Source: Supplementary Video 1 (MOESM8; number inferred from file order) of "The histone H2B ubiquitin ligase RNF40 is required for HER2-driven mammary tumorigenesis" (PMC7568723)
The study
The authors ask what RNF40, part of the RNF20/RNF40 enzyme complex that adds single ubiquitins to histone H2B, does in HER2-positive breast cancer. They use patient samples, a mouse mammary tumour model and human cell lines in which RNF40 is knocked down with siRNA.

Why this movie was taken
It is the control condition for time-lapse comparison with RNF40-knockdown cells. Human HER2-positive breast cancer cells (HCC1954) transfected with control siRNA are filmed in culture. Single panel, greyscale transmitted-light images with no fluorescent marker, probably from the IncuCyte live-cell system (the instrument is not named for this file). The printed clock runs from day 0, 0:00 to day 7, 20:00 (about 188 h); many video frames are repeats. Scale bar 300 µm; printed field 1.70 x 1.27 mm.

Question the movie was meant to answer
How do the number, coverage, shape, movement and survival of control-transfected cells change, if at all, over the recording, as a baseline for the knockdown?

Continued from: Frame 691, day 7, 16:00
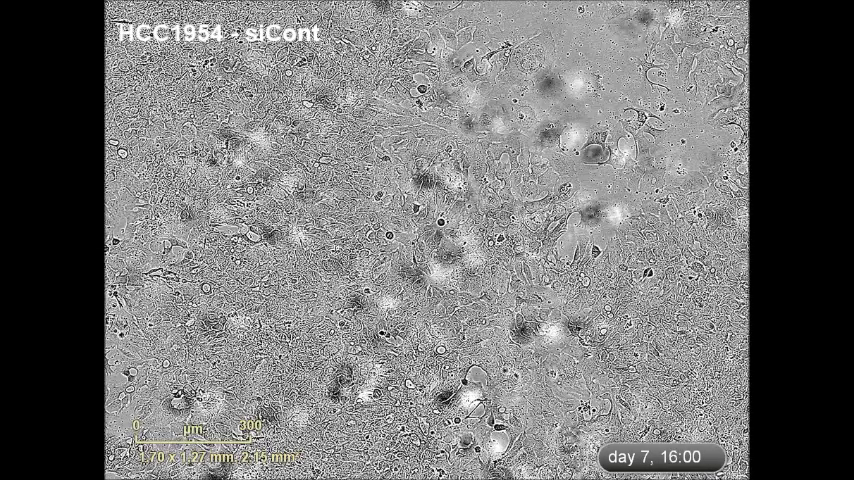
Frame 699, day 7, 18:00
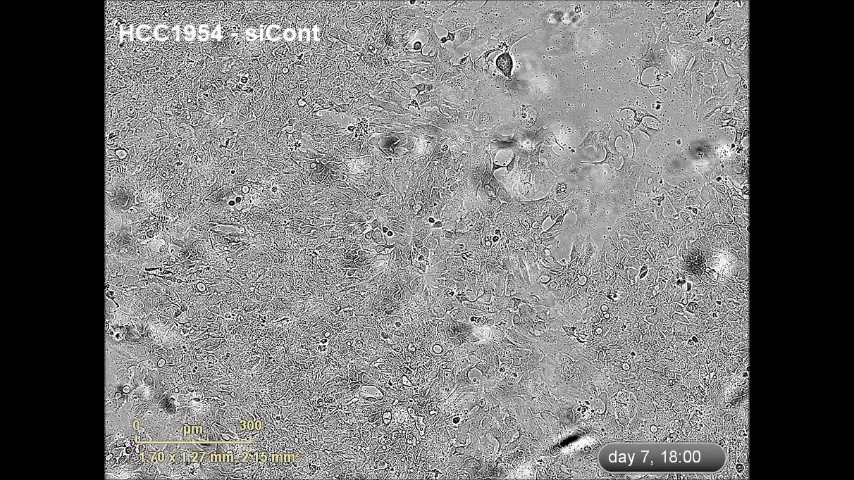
The sheet repairs itself quickly while its margin keeps tearing, and coverage stays near 85%. Neighbouring cells have nearly filled the smooth holes near the lower seam within two hours, probably by crawling and respreading. Out-of-focus bodies are only slightly fewer, so most of the lifted material is still drifting above the cells; the dark body over the apparent ring is gone, supporting the floating reading. The cells beneath it form open arcs, so that ring may have been an overlap, not a true closure.

Near the central seam, one single dark round cell has been replaced by two smaller, touching round bodies, and another now has a dark neighbour. Division of rounded cells would fit, especially for the first, but apoptotic fragmentation cannot be excluded.

At the open margin, new smooth openings appear beside a thin, dark, stretched cell, as tension would produce. Near the upper sheet, a compact teardrop-shaped cell now stands where the granular cell lay, and no spread granular cell remains there, so it probably pulled in its margin. The right-hand compact dark body persists, slightly slimmer, so its fate is unresolved.

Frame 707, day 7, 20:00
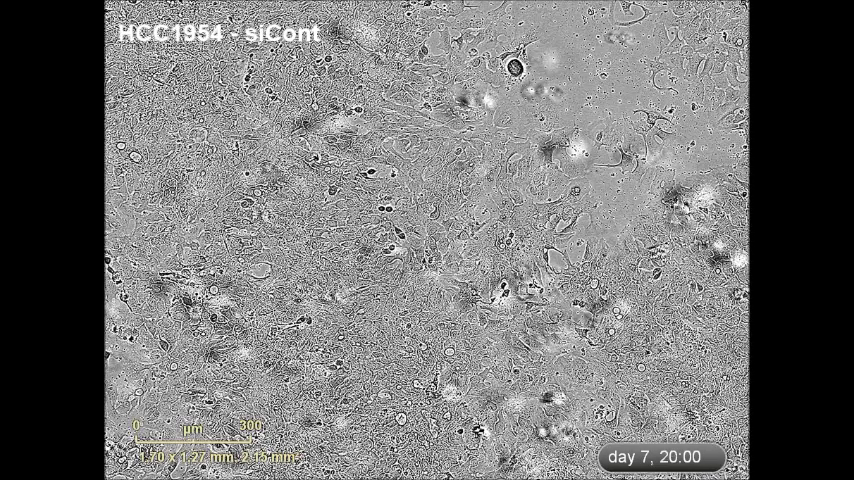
The sheet ends the recording still trading small tears for repairs, with coverage near 85%. At the open margin, flat cells now fill the openings beside the thin, stretched cell, and the oval hole near the lower seam has closed, as fast crawling and respreading would produce. Meanwhile, a new smooth hole with a thick, dark rim opens beside the older pair at the margin, and another appears in the left-hand sheet, so local tension or cell loss still breaks contacts.

The teardrop-shaped cell has rounded up in place, with coarse contents. Late mitotic rounding, contraction or early death would all fit, and its fate lies beyond the movie. Near the central seam, one dark pair is gone and another appears, so turnover continues. The right-hand compact dark body persists, unresolved.

Overall, control cells grew from about a fifth of the surface to near confluence despite continuous loss, which is the baseline for the knockdown.

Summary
HCC1954 cells carry extra HER2 copies, which in such cells are known to sustain growth, survival and motility, and a PIK3CA mutation (PMC10353540) that probably adds to PI3K signalling. At day 0 they were sparse, covering about a fifth of the surface. Through day 1 coverage hardly changed as they spread, gathered into islands and lost some cells. By day 2, apparent rounding-and-respreading divisions outpaced losses; coverage reached about half by day 4, 0:00, 55 to 60% by day 4, 18:00, three-quarters to 80% by day 6, 0:00, and roughly 85% by day 7, 4:00, with little further gain.

Expansion probably combined division, lamellipodial spreading and migration. Small, tightly packed cells made islands that fused into a sheet. The sheet stayed mobile: on days 3 and 4 smooth gaps opened and resealed within hours, and similar holes opened and closed through day 7, as expected if contractile tension competes with adhesion and crawling. Loss ran alongside growth: clumped bodies, debris and disappearing cells were seen from day 1 onward, and floating material was prominent at the end. An open area toward the upper right shrank but never filled.

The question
The movie answers clearly for coverage and shape, and only partly for number, movement and survival. The frames at day 0, day 4, day 6, 4:00 and day 7, 20:00 show control cells going from scattered, mixed shapes to a nearly confluent, packed sheet. Number clearly rises, but crowded cells cannot be counted reliably. Movement shows as island merging and gap closure, but single cells were not tracked. Most of the population evidently survives, yet without a death marker, dark round cells could be mitotic or dying. This is one field with no check of RNF40 level, so alone it is only a baseline. In the paper's companion knockdown movie, the cells start about as sparse but never form a sheet, and coverage stays at roughly a third or less late on; one field each cannot say whether division, survival or spreading accounts for the difference.

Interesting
1. At the open area, thin cells repeatedly enclose bare substrate in rings that reopen as arcs (day 5, 14:00 to day 7). The first opened at the foot of a tether and widened while the tether held. Tension may open holes that actin protrusions reseal. Recurrence of rings is fairly certain; whether one cell cycles, and the mechanism, are not. Test: film labelled actin and membrane every minute, with and without a myosin inhibitor.

2. Some large vacuoles persist for days and appear to split and fuse; others vanish abruptly, on day 2, late on day 4 with debris left behind, and on day 7, leaving a hole that neighbours fill. Macropinocytosis, engulfed cells or swollen lysosomes could explain them; cell-in-cell engulfment linked to mitosis occurs in adherent MCF7 breast cancer cells (PMC5505699). Persistence is clear, identity unknown. Test: fluorescent dextran uptake, LAMP1 staining and mixed-colour co-culture.

3. Several large, flat cells, isolated or sparsely grouped, vanish without obvious daughters (day 2, 14:00 to day 4), while islands of small cells expand. They may be polyploid or arrested, or contact may promote survival. Confidence is low, as few cells were followed. Test: lineage tracking with a cell-cycle reporter and caspase dye, plus DNA content, at different plating densities.

